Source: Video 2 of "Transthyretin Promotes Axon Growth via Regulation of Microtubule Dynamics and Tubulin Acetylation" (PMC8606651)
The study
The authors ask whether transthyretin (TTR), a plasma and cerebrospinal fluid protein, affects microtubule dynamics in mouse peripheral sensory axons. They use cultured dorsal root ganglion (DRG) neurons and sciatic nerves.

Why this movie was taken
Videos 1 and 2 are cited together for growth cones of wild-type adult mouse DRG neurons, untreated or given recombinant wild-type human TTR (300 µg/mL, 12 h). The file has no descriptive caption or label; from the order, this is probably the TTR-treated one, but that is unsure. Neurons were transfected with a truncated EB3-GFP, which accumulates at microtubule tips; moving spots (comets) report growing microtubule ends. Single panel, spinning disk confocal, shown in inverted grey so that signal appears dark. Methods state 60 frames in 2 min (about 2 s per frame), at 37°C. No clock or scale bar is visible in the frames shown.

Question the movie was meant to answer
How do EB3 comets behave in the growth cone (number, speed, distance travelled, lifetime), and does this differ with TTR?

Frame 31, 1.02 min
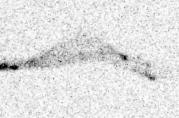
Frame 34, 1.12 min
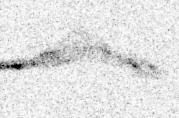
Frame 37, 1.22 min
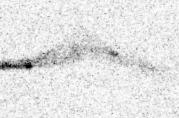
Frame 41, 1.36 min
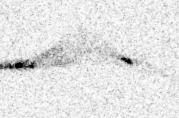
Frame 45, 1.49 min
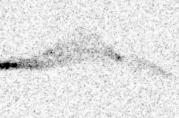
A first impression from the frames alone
A dense EB3 group leaves a stalled front and moves toward the cell body. Frames and notes: after the shaft cohort halts, EB3 becomes two-lobed at the neck entrance. Its densest part then moves back in regular steps at about the pace of forward comets, while a weaker front stays behind. Around frames 43-44 it becomes inseparable from incoming signal. Known: most axonal microtubules are plus-end-out, and backward comets are rare in DRG axons. Inference: a plus end grew backward on a minus-end-out microtubule, or one that turned in a hairpin at the entrance. A less usual option is that a growing microtubule or small bundle was itself pulled back, so the comet moved by sliding. Its start at the stall site makes a link between blocked growth and reversal worth testing. A queue of followers lighting up in sequence remains possible.

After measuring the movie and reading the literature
Microtubule tip signal doubles back in sensory axon
In one sensory axon (one event in one cell), a bright group of microtubule growth markers reached the base of the growth cone, and a bright group then travelled about one micrometre back toward the cell body at ordinary growth speed while a weaker front crept forward.

What is untested comes first. The movie has one channel, so whether microtubules grew backward or were slid backward, and which way they point, cannot be decided here. The event was seen once, in one cell, and one of two cohorts followed through the shaft reversed.

The movement itself is real. A cohort of EB3 signal enters the shaft in frames 25-26 and advances at about 2 px per frame to the base of the growth cone. At frame 37 the kymograph makes a V: the brightest signal turns back from x≈29 to x≈16 by frame 42, perhaps to x≈8 by frame 44. At 2-3 px per frame it moves at about 5-7.6 µm/min by the scale bar of Fig. 1B, like forward comets. A weaker front stays ahead; it slows to about 1 px per frame but does not halt. In a local-ridge test the backward line scores 5.6, against 8.6 for the best forward line here and at most 2.3 for any backward line in five other movies, all with clear forward lines. A shuffle test was also positive but unspecific.

Backward growth is the best reading at about 0.6. The front and the bright group move in opposite directions, which excludes bulk movement, and signal in the turning zone rises from 410 to 764 between frames 36 and 39, as if growing ends were added. Several measurements go the other way. The backward group lacks the distal tail a backward-growing comet should have. Its signal fades from frame 41. Saturation limits every brightness argument. Sliding therefore keeps about 0.2. A hairpin turn would explain the V and the upper lobe in frames 38-39, but the bend would be only about 0.4 µm and the backward group does not stay in a separate upper lane; I give it about 0.2. Growth on minus-end-out microtubules needs no such bend.

The paper gives no comet direction in the text searched. Fig. 1B appears to show this cell as +TTR, but its kymograph region begins distal to the event. The nearest report opened, in adult DRG neurites, already gives rare retrograde EB3 comets at 0.11 µm/s with 98% anterograde; DRG growth cones also show a retrograde minority. What is left as new is the start of a reversal at a slowed cohort, n=1, cause unknown. The next cohort passed the same place without reversing, so no rule follows, and no TTR effect can be claimed from one cell per condition. The test is EB3 with tubulin speckles at several frames per second, counting reversals at neck entrances in many cells.

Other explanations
Sliding of a growing microtubule or small bundle toward the soma, about 0.2. For: no tail reversal; begins at the slowed front. Against: signal rises; the front moves oppositely. Not testable without a tubulin marker.
Queue of forward comets lighting in turn, about 0.1. For: crowded shaft, 2 s sampling, clipped display. Against: 2-4 px steps, continuous line, smoothed peak 235-250 in f37-42 (flattened by clipping).
EB3-bearing organelle or aggregate, about 0.05. Against: comet speed, arises from the comet cohort.
Local focus change, tilt or display artefact, about 0.05. Against: steady frame statistics, opposite motions nearby. A local tilt is not excluded.

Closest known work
Nearest: PMC12876149 (opened in passages), adult DRG neurites with EB3-GFP: 98% of comets anterograde, rare retrograde comets at 0.11±0.03 µm/s. Same cell class, marker and speed (here about 0.09-0.13 µm/s). Left as new: only the start of the backward movement at a slowed forward cohort, seen once.
PMC6056669 (passages): adult mouse DRG growth cones, YFP-EB3, 82-88% anterograde, few retrograde. Differs: growth cone, not neck or shaft.
PMC9635824 (passages): retrograde flow of the microtubule array in neurites; a sliding precedent, whereas here a front moves forward meanwhile.
PMC4485311 (passages): review of microtubule looping and retrograde translocation in growth cones.
PMC7394546 (passages): plus ends turning in fly neurons.
PMC8284659 (passages): curled axonal microtubules after Eb1/Tau/XMAP215 loss.
PMC9550224 (passages): mixed microtubule polarity in young fly axons.

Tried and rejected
Frame-shuffle p values as main proof: rejected as unspecific, replaced by a local-ridge test without a formal null. First detector run gave no output. Tail asymmetry to tell growth from sliding: came out against growth, though lobes overlap and pixels clip. Separate upper lane for the backward group: not sustained. Earlier backward comet in f28-32: not significant. Complete stall of the front: rejected. General rule that slowing gives reversal: not supported, n=1, and the next cohort passed. TTR effect: not testable with one cell per condition. Signal conservation: rises to f39-40 then falls; display clipped and background crude.

